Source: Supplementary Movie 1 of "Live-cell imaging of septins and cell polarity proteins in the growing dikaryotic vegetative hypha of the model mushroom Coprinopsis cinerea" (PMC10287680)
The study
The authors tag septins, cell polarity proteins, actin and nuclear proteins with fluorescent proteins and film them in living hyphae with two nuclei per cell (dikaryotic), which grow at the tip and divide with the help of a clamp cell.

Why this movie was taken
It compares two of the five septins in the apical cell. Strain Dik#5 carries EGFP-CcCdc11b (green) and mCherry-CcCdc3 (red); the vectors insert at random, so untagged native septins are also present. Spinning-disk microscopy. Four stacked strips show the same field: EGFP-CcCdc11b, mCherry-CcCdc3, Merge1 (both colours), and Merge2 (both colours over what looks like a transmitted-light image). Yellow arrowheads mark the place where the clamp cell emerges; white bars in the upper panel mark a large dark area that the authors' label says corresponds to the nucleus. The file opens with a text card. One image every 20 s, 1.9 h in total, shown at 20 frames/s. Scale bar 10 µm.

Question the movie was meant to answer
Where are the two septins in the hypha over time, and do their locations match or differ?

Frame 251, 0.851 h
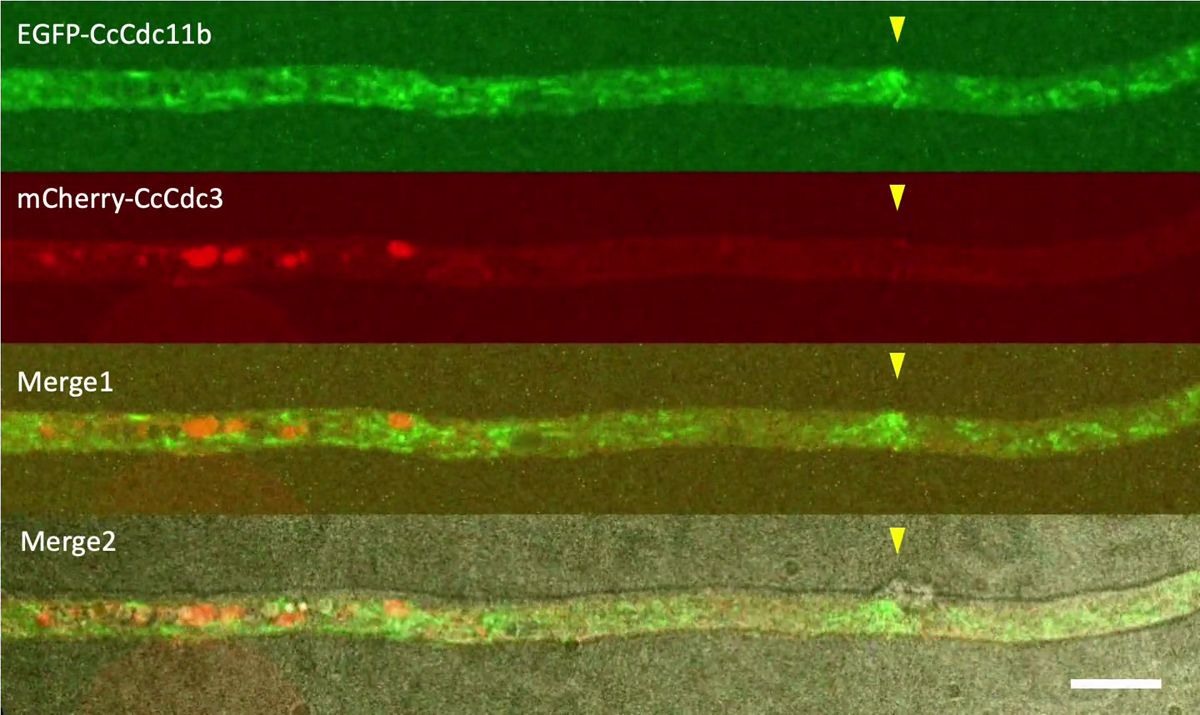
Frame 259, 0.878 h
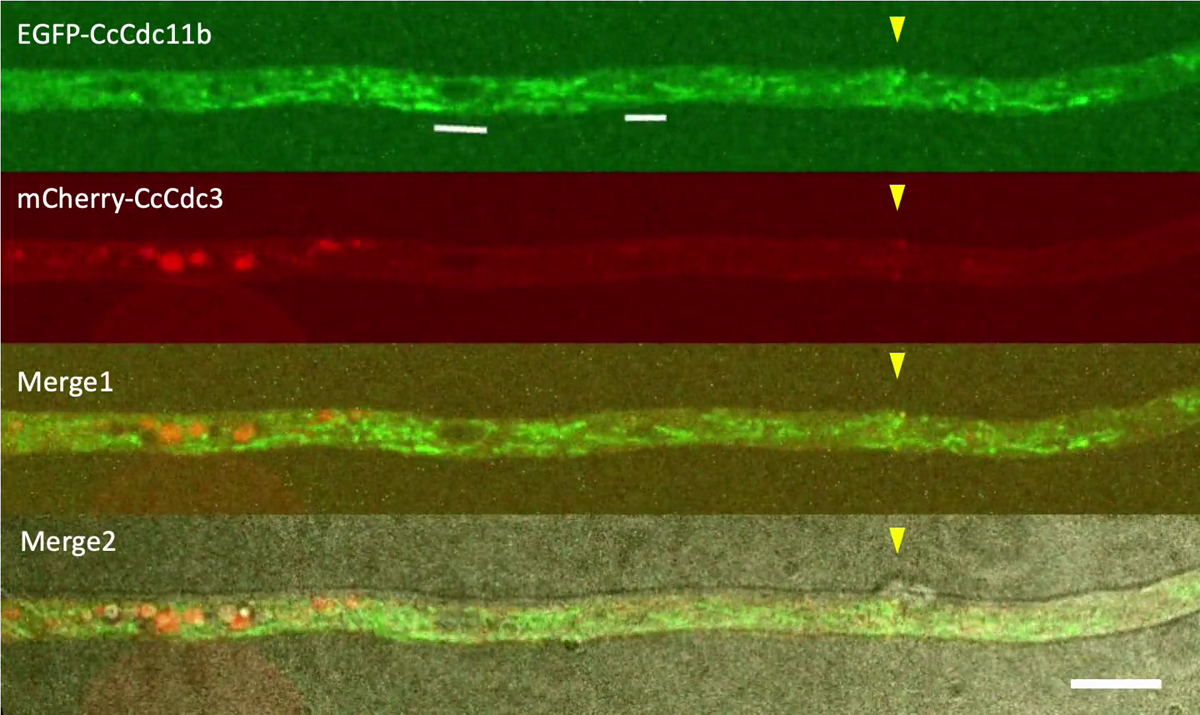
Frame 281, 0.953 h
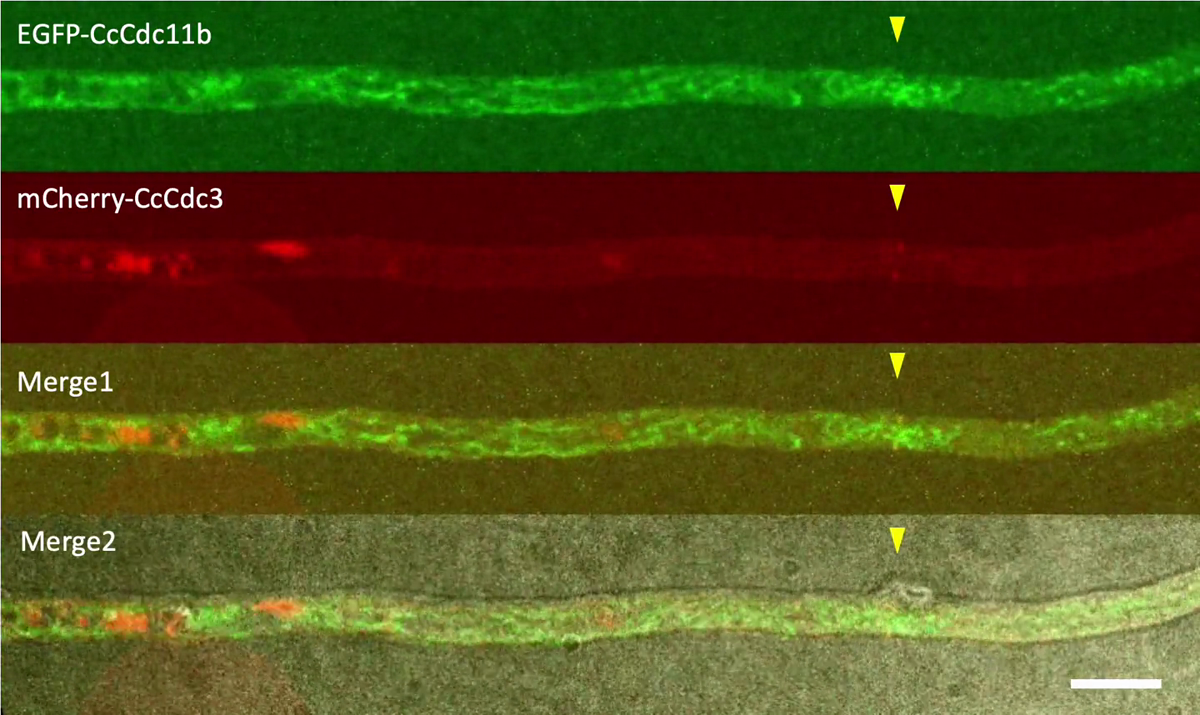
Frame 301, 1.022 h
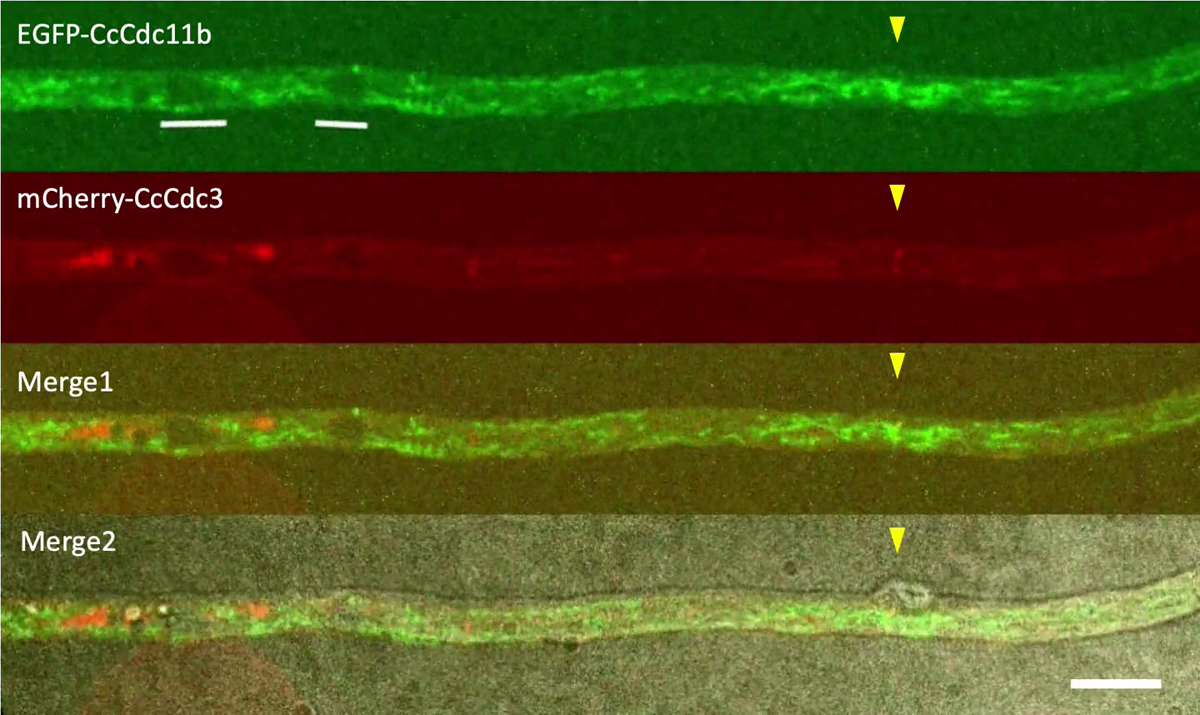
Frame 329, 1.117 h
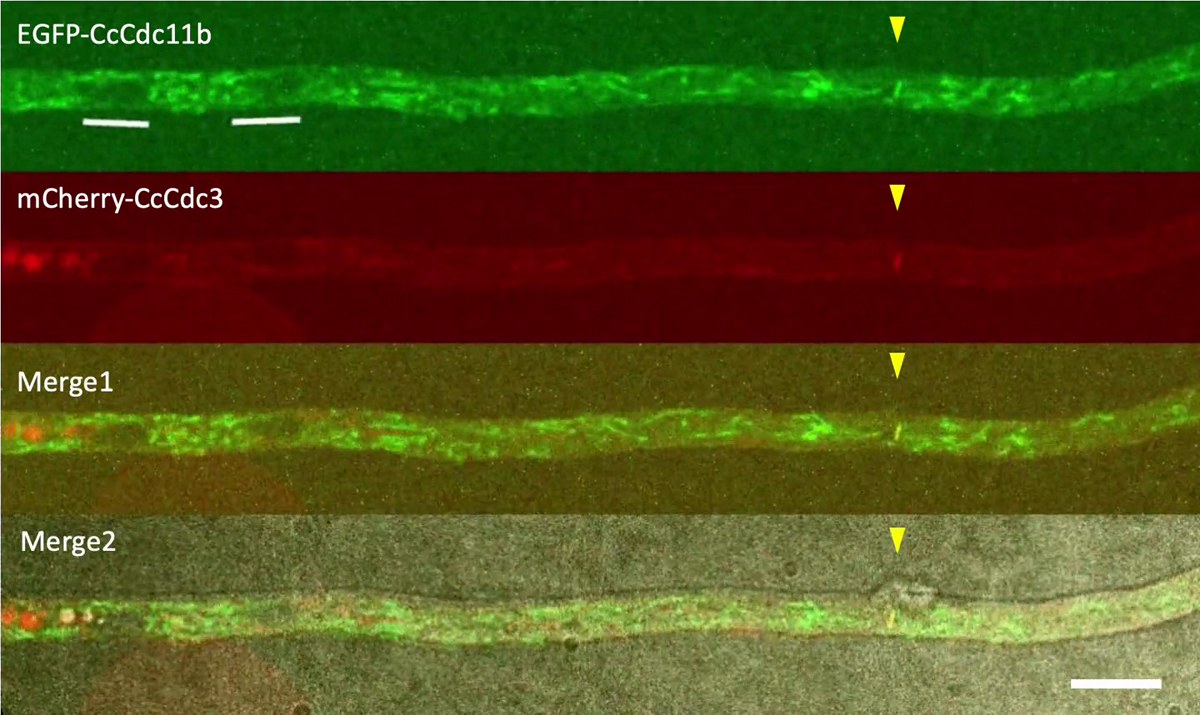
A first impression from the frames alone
A broad, fan-like CcCdc11b tangle surrounds the sharp CcCdc3 ring and disperses as the ring closes. Seen: at the division site CcCdc3 is two small spots that converge, while CcCdc11b is a bright core several micrometres across with streaks fanning in. By 1.117 h the core has dispersed to a thin bar on CcCdc3, with fewer streaks beside it. Established: in Neurospora, a septal actin tangle condenses into the contractile ring. Inference: CcCdc11b may follow a comparable tangle, or be a reservoir feeding the ring. The two septins would then share the final ring but be recruited differently.

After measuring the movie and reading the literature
Septin-marked threads crowd, then leave, a new septum
In the one mushroom hypha filmed, thread-like material carrying one septin crowds around the forming cross-wall and then moves away on both sides, while a partner septin is seen mainly in the narrow closing ring.

What is untested comes first. No movie here carries an organelle marker, a photoactivated CcCdc11b, or F-actin beside CcCdc11b, and CcCdc11b is filmed in one hypha only. What the core is made of, and why it forms, cannot be settled.

What is seen in that one septation is clear. CcCdc3 appears as two wall spots about 4 um apart that begin to converge near frame 270. CcCdc11b rises to about twice the hyphal average at the plane, in a zone 3.3 um wide against 1.4 um for CcCdc3, and no other stretch of hypha comes near it. If CcCdc3 were in the core in ring proportions, red on the flanks should rise by about 0.8; it averages -0.02. A small rise just tipward, about 0.1-0.2, means a weak pool or ring blur remains possible. During the second half of constriction the green signal splits and appears farther out on both sides, leaving a thin bar on the ring and then a depleted plane. The observation is therefore confirmed, except that the core is mostly tipward only at first.

The interpretation is partly supported. The two septins are distributed differently. An actin-like tangle should compact before constriction, as in Neurospora. Here the core narrows briefly to 2.4 um but then widens to 8 um while the ring closes. Most signal leaves rather than joining the ring, though a small flow cannot be excluded, and the total signal is not constant over the whole event. The core consists of the threads that fill the hypha, which the authors describe as tubular and tentatively assign to mitochondria or ER. Gathering and departure of such organelles is my preferred account, inferred and not shown.

In five other movies, CcCdc11a shows no cloud, CcCdc10 shows a brief cluster of puncta that condenses, and CcSpa2 shows no tubules but a weak diffuse rise. Only CcCla4 in Movie 14 shows a comparable cloud, already reported by the authors. That both proteins ride the same organelles is weakened by two facts: Fig. 5a-e shows no CcCla4 cloud at septation, and the Movie 14 cloud peaks before the ring is visible, whereas the CcCdc11b core coexists with it. I lowered that probability to 0.27.

What is left as new is a description: the width, timing and two-way dispersal of CcCdc11b around one closing septum, within a behaviour that the paper partly describes.

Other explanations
1. Septin tangle following an actin tangle, as in Neurospora (about 20%). For: early tipward bias; a transient narrowing of the green core to 2.4 um in frames 259-275; CcCdc10 puncta condense into a ring in Movie 2; in Neurospora some myosin filaments also leave tipward after the ring forms. Against: the core then widens (3.5, 8.3 um) during constriction instead of compacting beforehand, and CcCdc3 is weak or absent in it. F-actin overlap untested.
2. Reservoir feeding the ring (about 10% as the main role). For: a thin Cdc11b bar remains. Against: most of the signal that leaves appears farther out. A small flow cannot be excluded; photoactivation is needed.
3. Autofluorescence or tag-driven sticking to organelles (about 15%). For: noisy green display, random insertion beside native protein, no untagged control. CcCla4-EGFP looks reticulate in Fig. 5f-j but diffuse in Fig. 5a-e, so thread patterns vary between strains or settings. Against: weak-signal Movie 9 shows no tubules; the tag also marks the tip ring and septum.
4. Extra cytoplasm or thickness at the clamp: may contribute. Movie 9 rises to 1.36 with the clamp included. It cannot explain 1.9 in green with nearly flat red.

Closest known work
PMC10287680 (source, opened in full): same tubular CcCdc11b and septum signal, and the nearest cloud (CcCla4). Left as new: the timing, width and two-way dispersal of CcCdc11b around the ring in 1 hypha.
PMC4011870 (opened at passages): Neurospora septal actomyosin tangle. Same: broad structure before the ring, anterior-biased compaction, some filaments leaving tipward. Differs: actin and myosin, compaction before constriction; no septin data in the passages read.
PMC3963935 and PMC12132285 (search openings only, not opened): septin heteropolymers that differ in composition; tagging can alter septin localisation.
Searches for organelles at septa and septins on mitochondria returned no direct match in titles or openings; this is a limited search.

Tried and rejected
Chance streak density: rejected. Red too dim to show a tangle at ring proportions: rejected (0.8 expected, -0.02 found), but a weak pool up to about 0.2 is not excluded. Bleaching as the only cause of dispersal: unlikely over frames 291-332, since signal appears farther out; later loss may include it. Corrected from my first version: constriction starts near frame 270, not 285; the core lasts through the first half, not most, of constriction; duplicates are 36% of frames 190-439. Failed script rerun; clipped red crop replaced. Green reaches 255 in some frames, so peaks may be underestimated. M14 widths rest on an approximate 5.1 px/um, because the scale bar touches the strip edge.

